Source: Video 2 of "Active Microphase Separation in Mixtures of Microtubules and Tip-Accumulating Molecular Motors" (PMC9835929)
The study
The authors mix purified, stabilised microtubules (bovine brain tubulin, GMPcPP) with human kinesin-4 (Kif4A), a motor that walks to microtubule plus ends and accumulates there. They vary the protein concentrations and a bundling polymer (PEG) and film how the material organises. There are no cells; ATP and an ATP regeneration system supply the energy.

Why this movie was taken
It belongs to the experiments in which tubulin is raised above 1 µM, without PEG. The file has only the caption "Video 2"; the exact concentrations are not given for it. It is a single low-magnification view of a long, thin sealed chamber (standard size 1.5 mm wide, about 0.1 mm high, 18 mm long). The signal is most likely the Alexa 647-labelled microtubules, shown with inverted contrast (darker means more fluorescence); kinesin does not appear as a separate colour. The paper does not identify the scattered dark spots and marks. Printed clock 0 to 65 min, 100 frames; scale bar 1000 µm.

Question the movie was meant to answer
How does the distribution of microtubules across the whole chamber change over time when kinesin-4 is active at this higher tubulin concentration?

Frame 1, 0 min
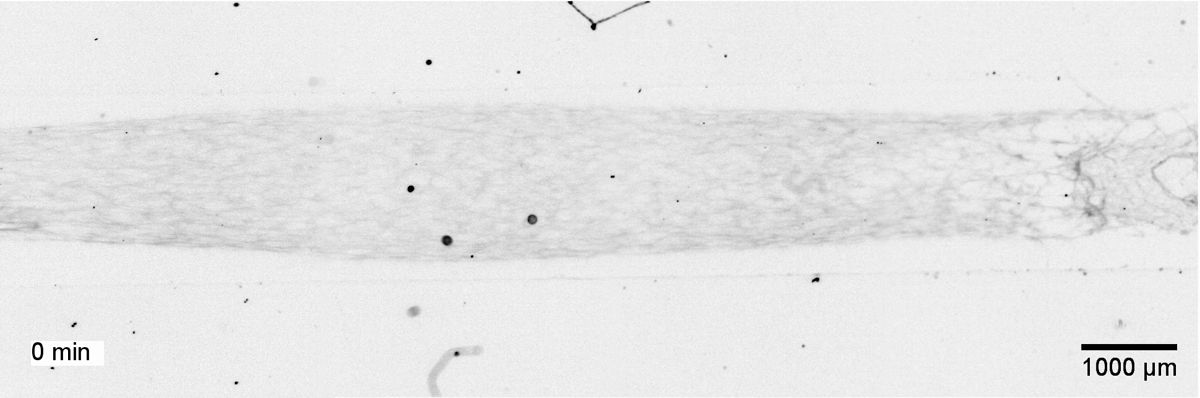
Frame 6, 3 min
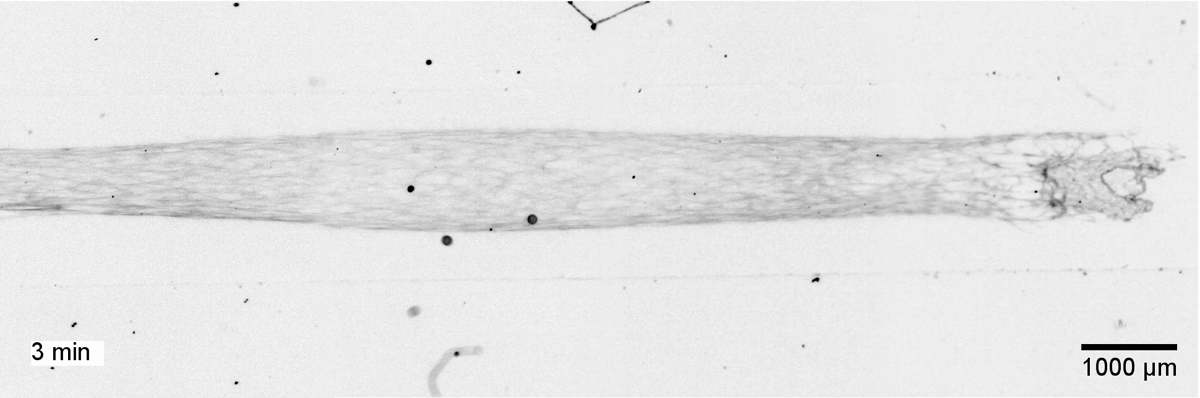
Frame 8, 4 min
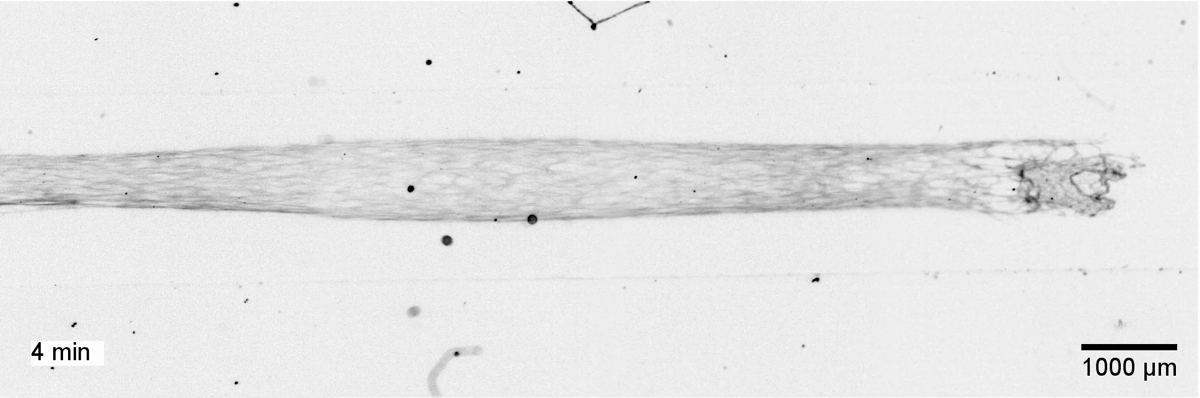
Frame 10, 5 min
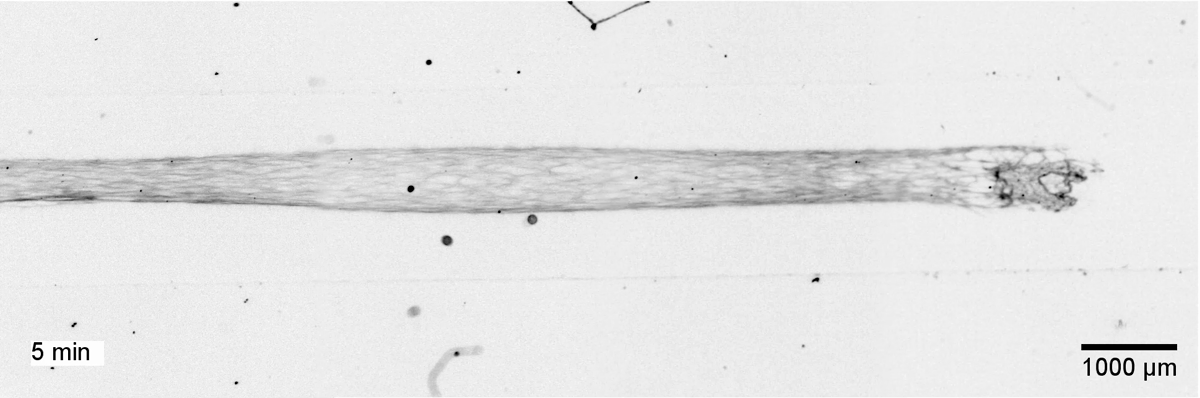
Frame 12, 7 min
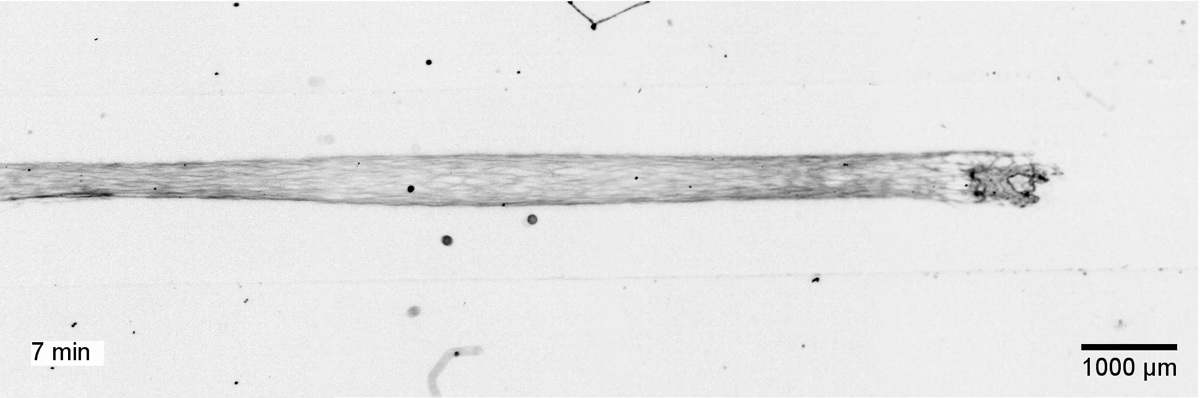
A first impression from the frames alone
Thinning and shortening run on separate clocks: fast thinning stops while slow shortening continues. Seen: the middle loses about 15% of its width per minute for roughly 11 min with only a few percent shortening per several-frame interval. It then levels off near 0.13 mm while length keeps falling about 4% per minute. An isotropic contractile gel with uniform links would not arrest along one axis and continue undiminished along the other. Inference: the initial alignment may make it easy to zip parallel microtubules together sideways, while end-to-end shortening needs sliding or reorientation. Drag on a long body is an alternative for the early phase, but it does not readily explain why the sideways process stops first.

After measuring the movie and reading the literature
Network stops thinning, keeps shortening, then fattens
In one recording, a motor-driven microtubule sheet collapses sideways into a thin cord within about 22 minutes, but the cord keeps shortening by about 4% per minute for another 20 minutes and becomes wider again as it does so.

The observation holds, in one recording. A microtubule sheet about 1.7 mm wide thins at 11-17% per minute for some 13 minutes, then more slowly, and stops near 0.13-0.15 mm at 22-24 min. Its length, measurable once both ends are in view, falls 3.9-4.4% per minute from 12 to 44 min without a break where thinning stops. Tracking texture in the middle shows this is not only end retreat: after a slight initial stretch the middle shortens at a steady 2% per minute from 5 to 23 min, while thinning drops from 17% to about zero. Fluorescence per unit length agrees. The first reader missed that the cord then fattens, from 147 to 221 µm, at every threshold tested.

The cause is untested. There is no differently shaped chamber, orientation map or depth stack for this sample. The reader's key premise, that an isotropic gel could not stop on one axis and carry on along the other, is contradicted by published work: isotropic actomyosin rectangles contract on the short side first, the long side later, and regain their aspect ratio; actomyosin sheets finish thinning before shrinking laterally. Here too the total contraction is about 7.8-fold across and at least 8.7-fold along, and the end region shortens about four times faster than the middle. Edge-led contraction of a slender body is the simplest account of the order of events (inference, about 60%).

Several results go against that reading. Drag should ease as the body shortens, yet the axial rate is constant. In rough models, a density-limited isotropic fluid stopped on both axes together and an elastic gel hardly re-widened; an added axial stress fitted the late phase but not the early one. Against the novel reading, the 10 µM sample in Video 4 never re-widened, and rounding or tilting of the cross-section could alter a projected width.

The paper plots width, not length, and describes a plateau; Figs. 2, 4, 5, 8 and 9 contain no comparison of axes. Supplementary figures were unavailable.

There is no independent repeat. Video 7's '4 µM MT' segment is the same recording rotated: immobile spots match and both tips coincide within about 20 µm at eight of eight times, but with a clock 1.27-1.29 times faster. Its figure series is captioned as containing PEG. Rate ratios survive; absolute rates and conditions need the authors' records. The decisive test is a square beside a long chamber, imaged in depth.

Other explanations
1. Internal anisotropy (first reader: easy sideways zipping, axial shortening by sliding). For: axial rate constant and independent of thinning; axial striation visible. Against: no orientation or polarity data; its key premise, that an isotropic gel could not do this, is contradicted by PMC5067607; adding axial stress to my model gave the late phase (-3.2%/min length, +1.6%/min width) only at a drag too low for the early phase, and at higher drag it failed. About 0.25.
2. Filaments turning toward the surface. For: side spikes appear about frames 43-57, near when widening begins; at 10 µM order is lost as a surface monolayer forms. Against: at 10 µM, where that is documented, the width kept falling. About 0.2 as contributor to widening.
3. Projection: cross-section rounding or tilting. For: in Video 4 width falls while thickness rises from about 13 to 44-51 px, and Fig. 5c shows a tilted, rounding section. Against: the rebound continues for over 30 min along the whole cord. About 0.25 as contributor.
4. Density-limited isotropic fluid alone: predicts that both axes stop together. About 0.05.
5. Blooming: rejected by multi-threshold widths.
6. Falling fuel or motor activity could offset easing drag and make the rate look constant: not testable here.

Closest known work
Nearest: PMC5067607 (passages read), light-activated actomyosin rectangles. Same: short side contracts before long side, aspect ratio rises transiently; in a channel, sideways contraction first, then fibres aligned along the axis. Differs: actin/myosin in a surrounding gel; no re-widening of the short axis in the passages read.
PMC6018151 (passages read), poroelastic actomyosin sheets: vertical contraction essentially complete before lateral begins. Differs: thickness vs radius, ends in buckling.
PMC4764591 (passages read), dynein-contracted microtubules: width measured, contraction uniform along the channel, fixed final density. Differs: no length shortening reported in the passages read.
PMC9617906 and PMC13274700: abstracts only.
Left as new: in a microtubule/kinesin-4 cord, the near-constant axial rate through and after lateral arrest, and the re-widening. One recording.

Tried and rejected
First width routine failed on background noise, replaced in a check. Axial tracking crashed, rerun; a static spot gives false zero velocity at x=420, so x=390-480 was left out of the fits. Length rates in a check used a wrong column and are discarded (a check is correct). Blooming rejected. Video 7 taken at first as a replicate; shown to be the same recording. Its segmentation fails before about 10 min. The models explore few parameters and are illustrations, not fits.

